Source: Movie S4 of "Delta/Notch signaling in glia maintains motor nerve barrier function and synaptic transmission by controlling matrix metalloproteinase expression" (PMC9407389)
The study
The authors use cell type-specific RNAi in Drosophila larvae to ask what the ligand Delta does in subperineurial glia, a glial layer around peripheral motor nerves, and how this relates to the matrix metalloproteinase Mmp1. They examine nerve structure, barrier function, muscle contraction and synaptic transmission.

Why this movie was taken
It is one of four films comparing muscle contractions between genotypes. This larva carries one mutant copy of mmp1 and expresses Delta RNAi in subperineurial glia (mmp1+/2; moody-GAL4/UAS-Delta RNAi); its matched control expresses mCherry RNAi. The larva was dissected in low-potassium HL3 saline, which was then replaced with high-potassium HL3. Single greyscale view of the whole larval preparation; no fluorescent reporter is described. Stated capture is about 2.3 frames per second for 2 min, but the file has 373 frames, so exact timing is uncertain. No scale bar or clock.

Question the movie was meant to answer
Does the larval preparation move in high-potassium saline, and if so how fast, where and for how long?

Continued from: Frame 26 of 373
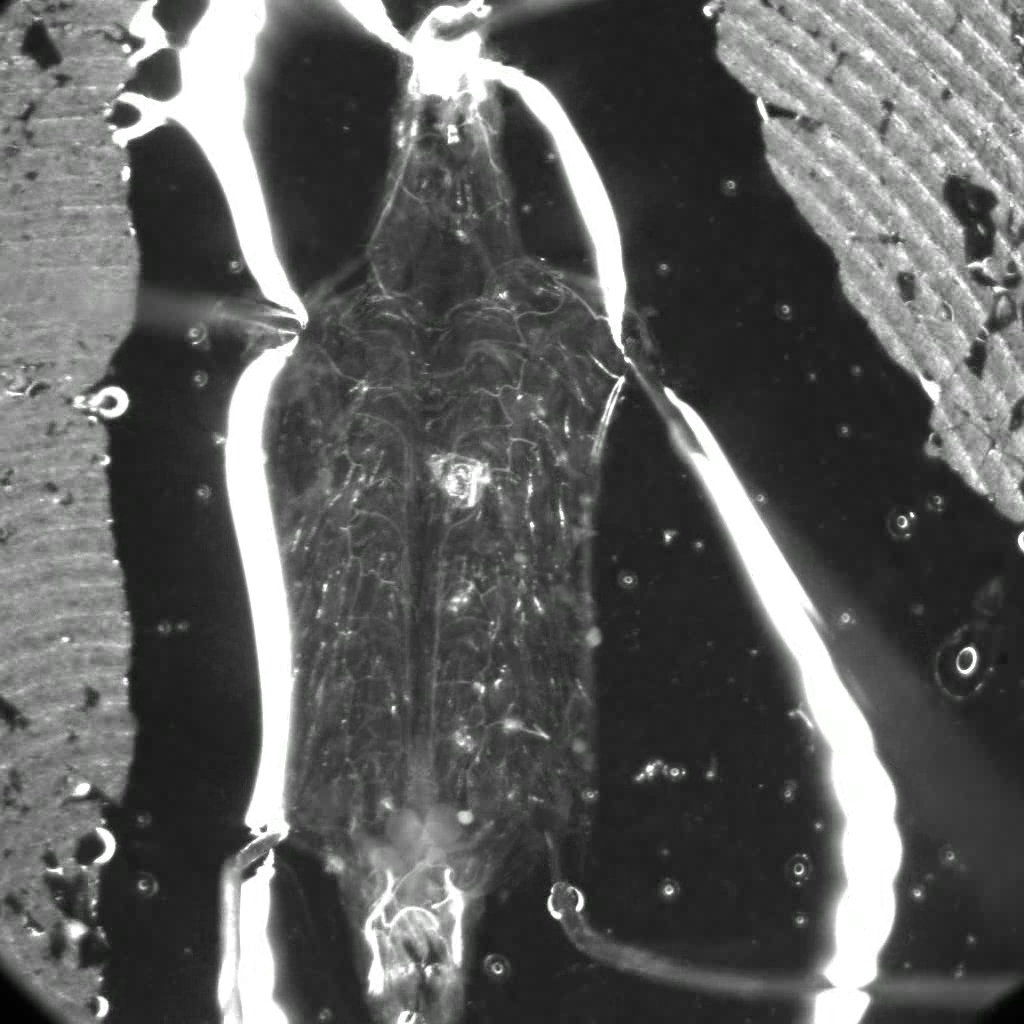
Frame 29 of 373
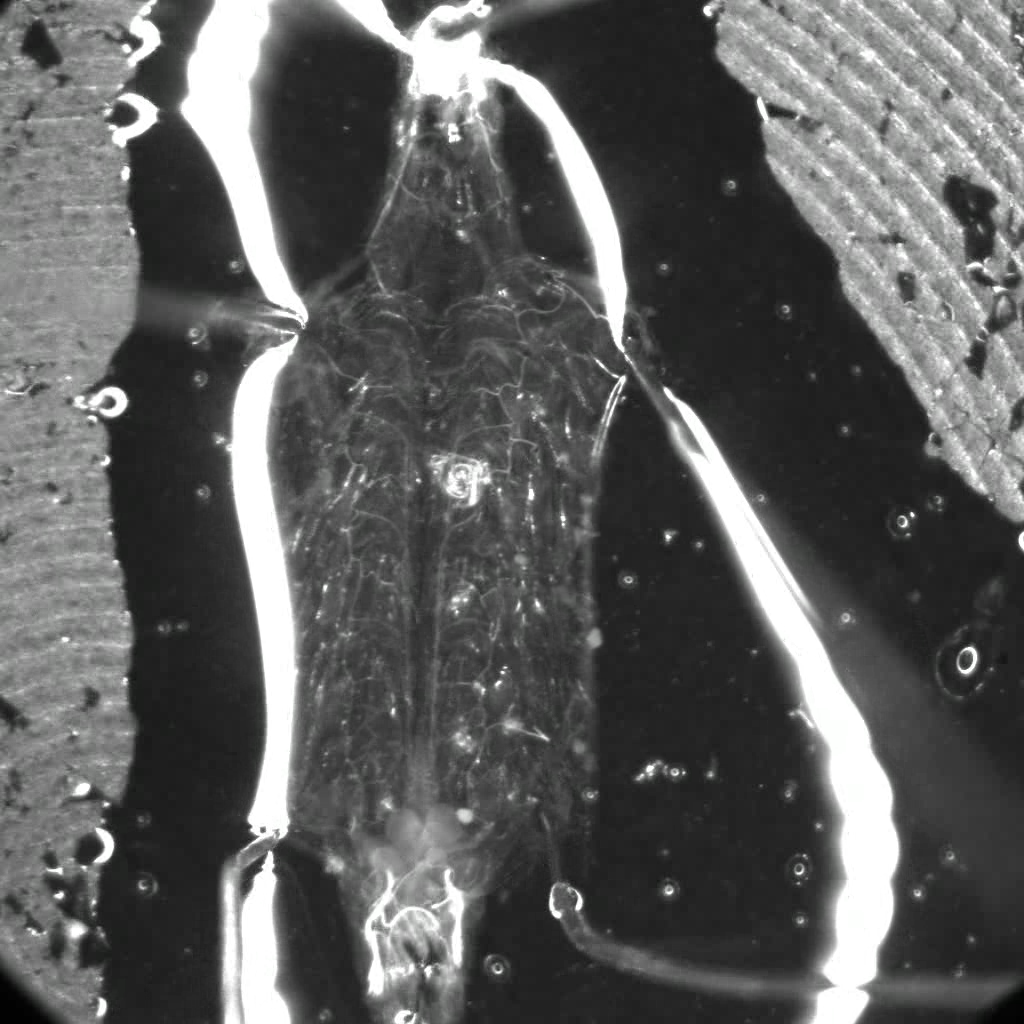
The neuromuscular system stays quiet. No segment shortens, no wave passes between the tail and the brain, and the brain lobes, midline nerves and tracheal branches keep their spacing. The only steady change is passive: the meniscus along one flank keeps creeping inward and thinning, and a small fluid bridge near the tail breaks, while the muscle bands beneath hold their length. The faint changes in muscle highlights are too small to count as twitches and probably follow the thinning film.

High-potassium saline has not visibly arrived, so axons and muscle fibres are probably still polarised in leftover low-potassium HL3. This slightly longer baseline shows that draining the bath does not by itself set off visible movement in this preparation. It says nothing about the subperineurial seal or the effect of losing one mmp1 copy.

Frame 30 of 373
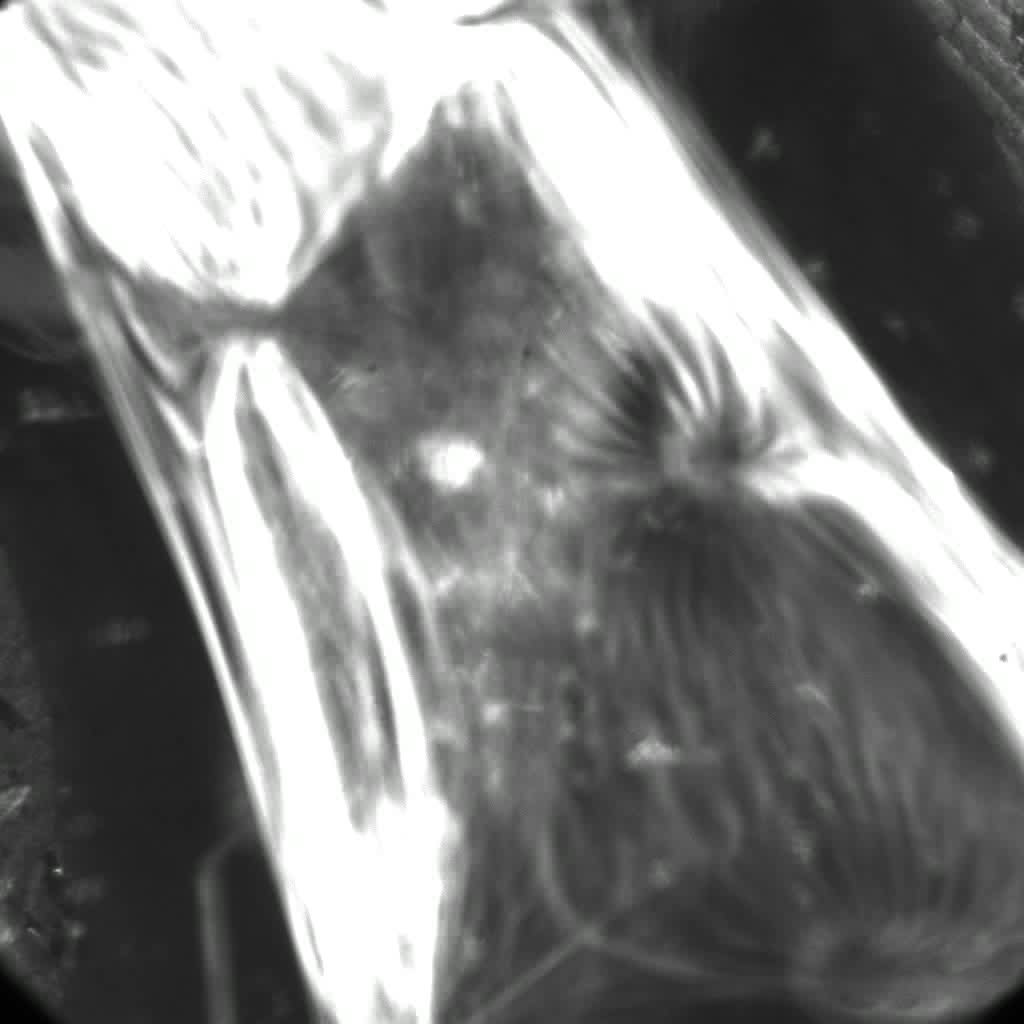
New saline is probably now flooding over the larva, making this the likely start of the high-potassium challenge. Within one frame, broad curved fluid surfaces replace the narrow menisci and sweep across both flanks and the posterior body, while a bright landmark on the midline stays close to its earlier place, so the fillet appears to remain pinned. The fan-shaped streaks near one pin resemble puckered body wall, but they continue into the fluid surface and are probably refraction. A contraction beneath it cannot be confirmed or excluded.

If this is high-potassium HL3, it will lower the potassium gradient first at exposed muscle fibres and perhaps at motor terminals, whose glial cover is less complete than that of the nerve. Axons inside the nerve should depolarise later if the subperineurial seal holds, and sooner if it leaks. The quiet baseline ends here, but any response must wait for a clear view.

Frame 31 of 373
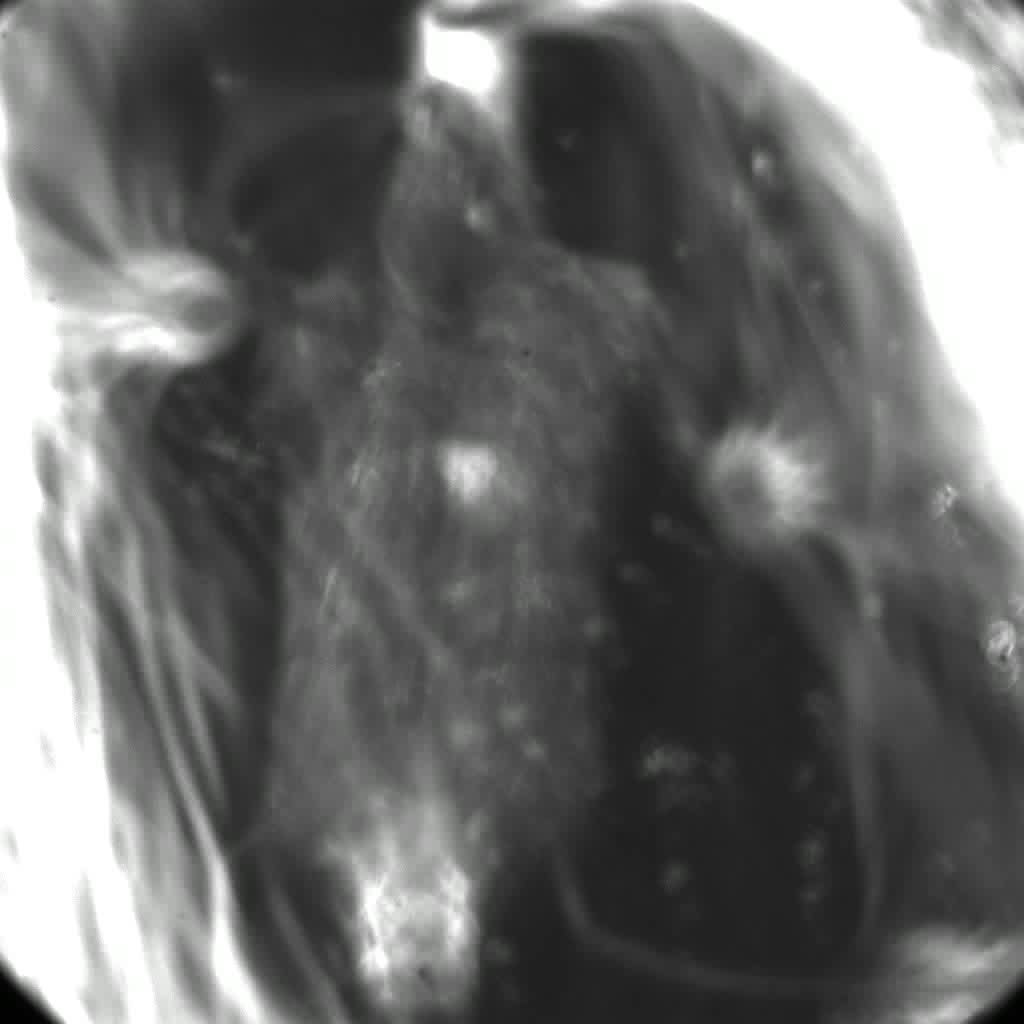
The larva's muscles and nerves are now probably bathed in the incoming saline, presumably high-potassium HL3, but no contraction can be confirmed. The fluid front has moved outward past both flanks, so the fillet's outline shows again, blurred, beneath it. The fan of streaks beside the flank pin has collapsed to a compact meniscus around the pin, which supports refraction over puckered muscle. The midline landmark shifts only slightly, within what changing refraction could produce, so the fillet still seems anchored. Its flank edges look drawn in between pins, but this could be their pinned shape, optical distortion or early shortening.

Once potassium mixes through the residual film, exposed muscle fibres should depolarise and admit calcium through voltage-gated channels, whatever the state of the glial seal. An early, body-wide shortening would therefore not show a leak by itself. Whether axons drive movement, and for how long, needs clearer frames.

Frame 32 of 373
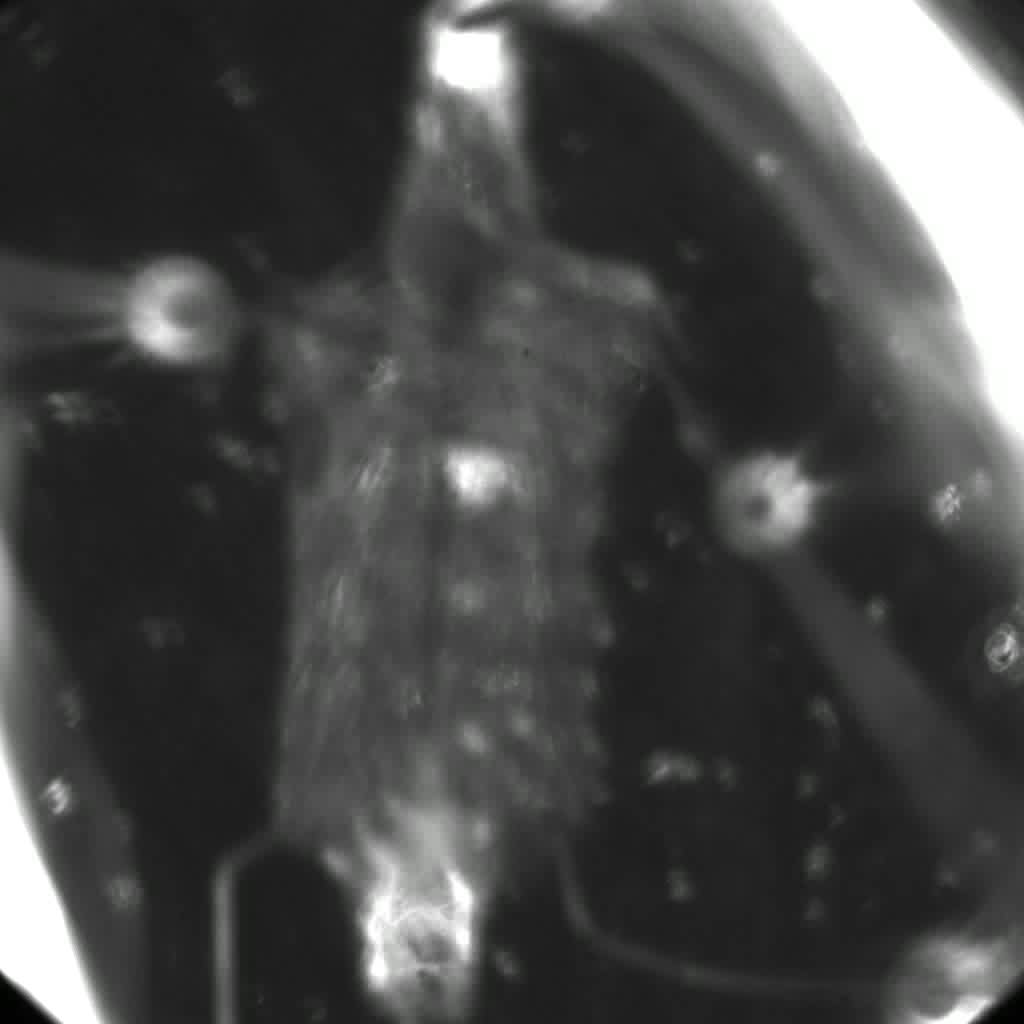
The larva's muscles now lie under a deeper, smoother layer of fluid, presumably high-potassium HL3, and still show no clear contraction. The streaked surfaces have cleared from both flanks, so the pinned outline and muscle striping are sharper, while the midline landmark and both ends nearly hold their places. One posterior corner sits slightly further in, but a pin and the landmark also shift as the fluid settles, so refraction could explain this. The opposite flank shows small, regularly spaced bumps that probably mark segmental folds; they may have been hidden by blur, so they are not proof of shortening.

The fan of streaks near the flank pin has not returned, which strengthens the refraction reading. Potassium is probably still mixing through the residual film, so muscle fibres may not be depolarised enough to contract. This brief stillness cannot show that the glial seal is protecting the axons, but later movement should now be easier to see.

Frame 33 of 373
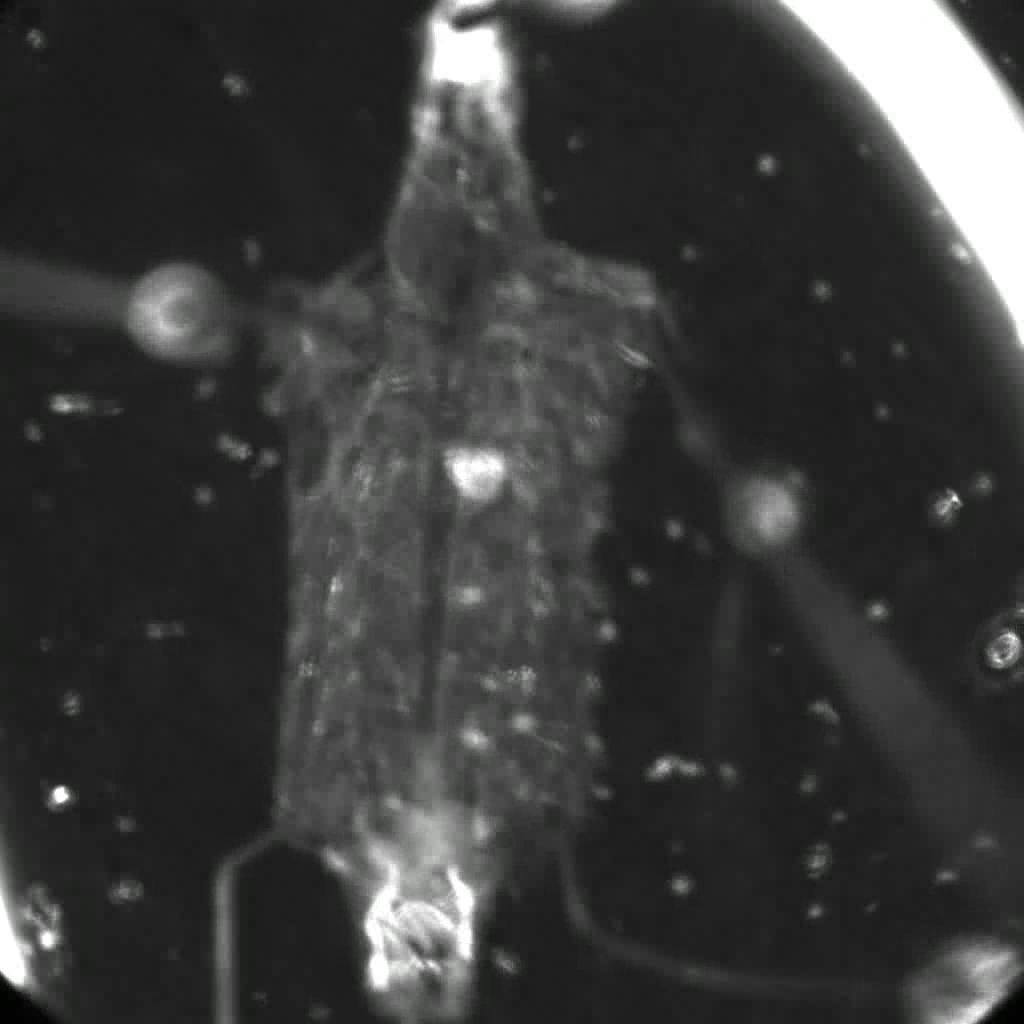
The larva's muscles still do not visibly contract, although the refill now appears largely complete and the fillet lies under a deeper, flatter bath. The menisci around the flank pins and much of the fluid slope beyond one flank have gone, so muscle striping shows better, but the tissue is still out of focus and fine movements could be hidden. Both ends, the midline landmark and the pinned flank corner keep their spacing, and neither flank draws in. The small bumps along one flank also stay where they were, which supports reading them as segmental folds or attached tissue rather than the start of shortening. The posterior corner that seemed to sit further in shows no further movement, which fits refraction.

If this is high-potassium HL3, the muscle fibres are probably still exchanging potassium through the old film and between neighbouring fibres, and so may not yet have reached contraction threshold. The interval is too short, and too blurred, to credit the glial seal with protecting axons.

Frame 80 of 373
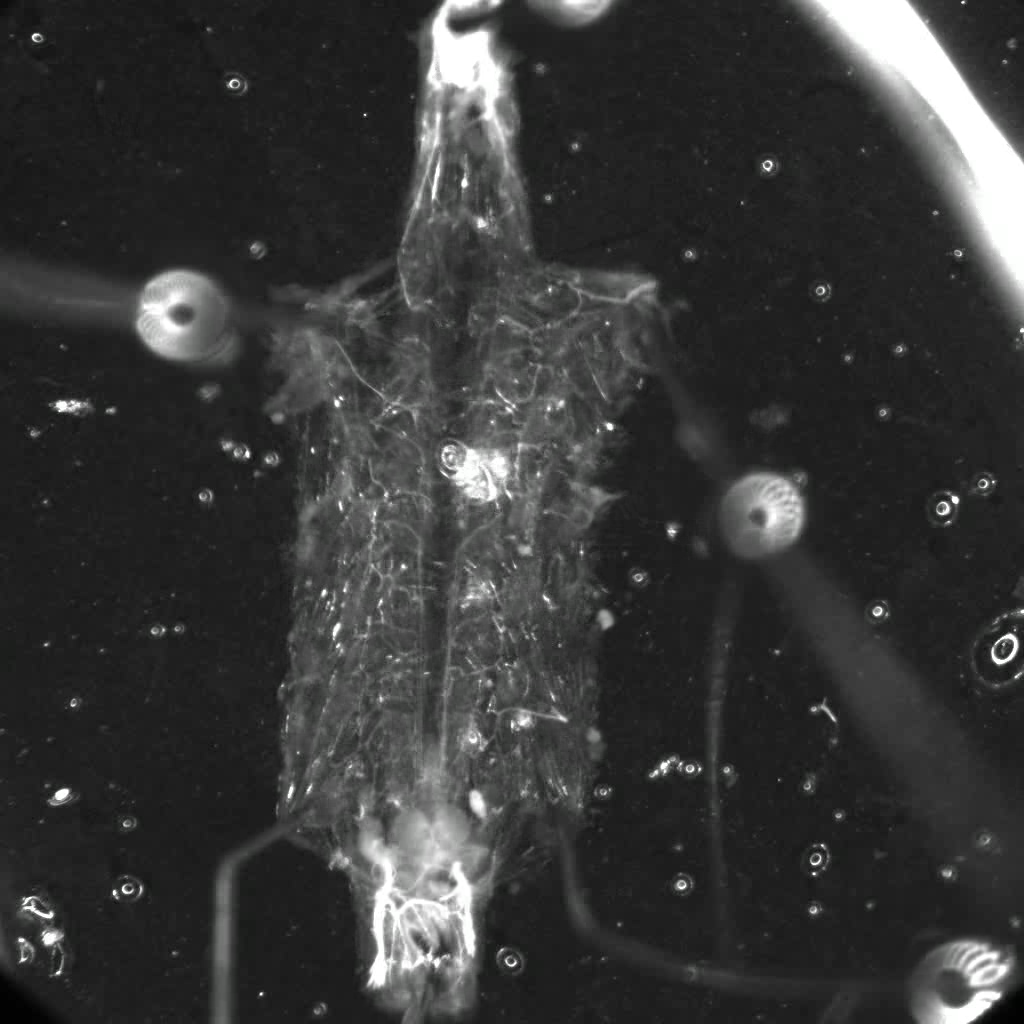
The body-wall muscles probably begin contracting near the tail and pass the movement slowly forward, after what looks like the high-potassium exchange. Once focus sharpens, the wall only creeps and settles for about 25 frames. From about frame 58 a transverse fold builds near the tail, first on one side, and by about frame 66 it crosses to both. It then flattens while the wall in front of it slides toward the brain. The slide peaks at the tail end near frame 71 and in the next segments near frame 77, and it carries the posterior wall about 2% of the preparation's length. Mid-body has only begun to follow, so the wall between is compressed. The posterior flank also draws in, leaving a small tag of tissue projecting, while both pinned ends hold.

A bilateral fold handed forward from the tail resembles the forward-crawling wave of intact larvae, in which left and right sides contract together (PMC3616270). It would fit motor axons firing in sequence. A single slow event could also be muscle fibres depolarised by potassium and pulling through the shared wall. Neither cause identifies a leaky glial seal, and the effect of losing one mmp1 copy needs the matched control.

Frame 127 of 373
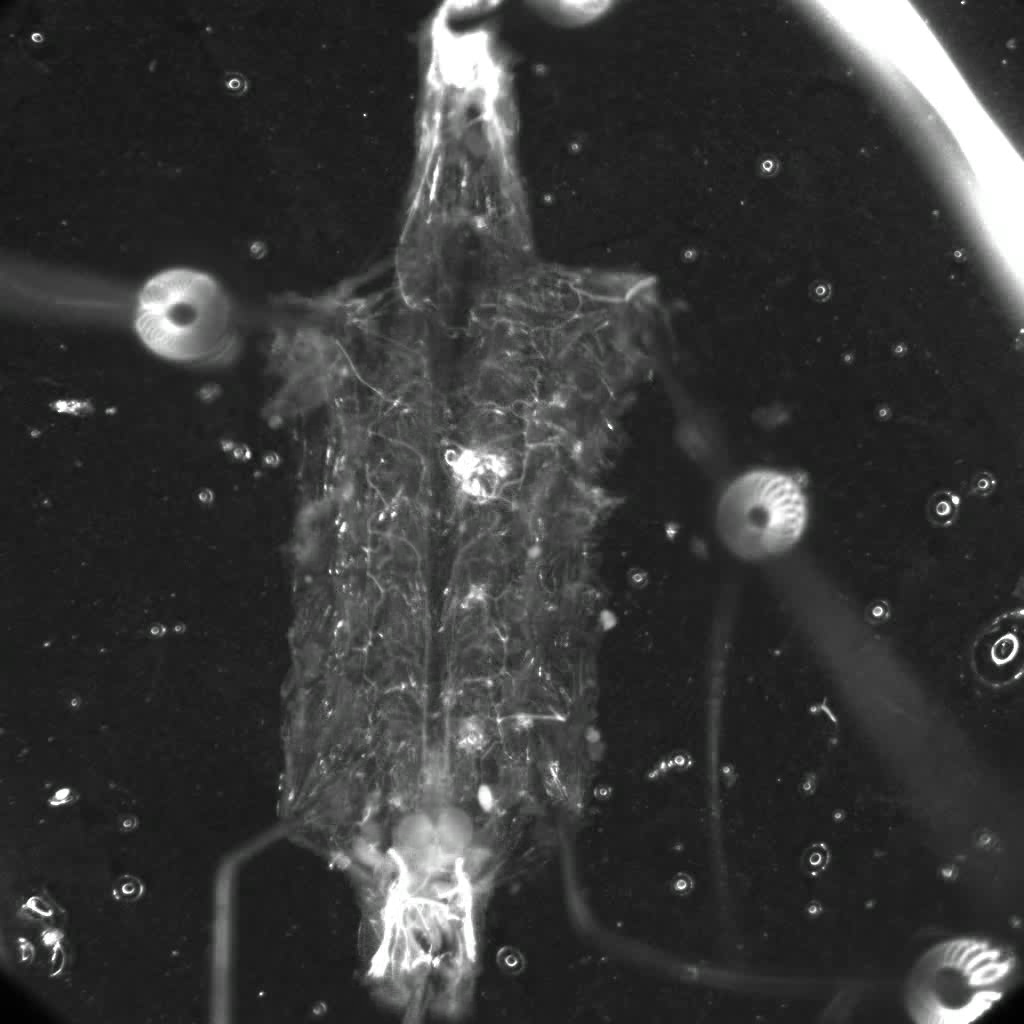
The slow movement that began near the tail reaches mid-body and then the half nearer the brain, before the muscles fall into a lull. Mid-body slides toward the brain most strongly near frame 89, by about 1% of the preparation's length, and the wall nearer the brain follows more weakly between about frames 97 and 106. The paired midline nerves crowd together as the tissue beneath them shortens, then begin to part again. Paired tracheal branches also become more kinked, while the pinned ends, brain lobes and overall outline barely move.

Smaller changes accompany it. On one side of the anterior half an oblique fibre or fold lights up as a beaded line, then fades, while a wrinkled patch near the anterior corner persists. Some fibres may relax while others stay shortened, or slack fibres may buckle as neighbours pull.

The tail-to-brain order, which took roughly 40 frames, fits serial motor output better than every fibre being depolarised at once, but one weak sequence could still be mechanical coupling. Movement becomes small over the last 10 to 15 frames. Inactivating sodium channels in axons, or calcium channels in muscle, might explain this, but a pause is equally possible, so barrier function stays unresolved.

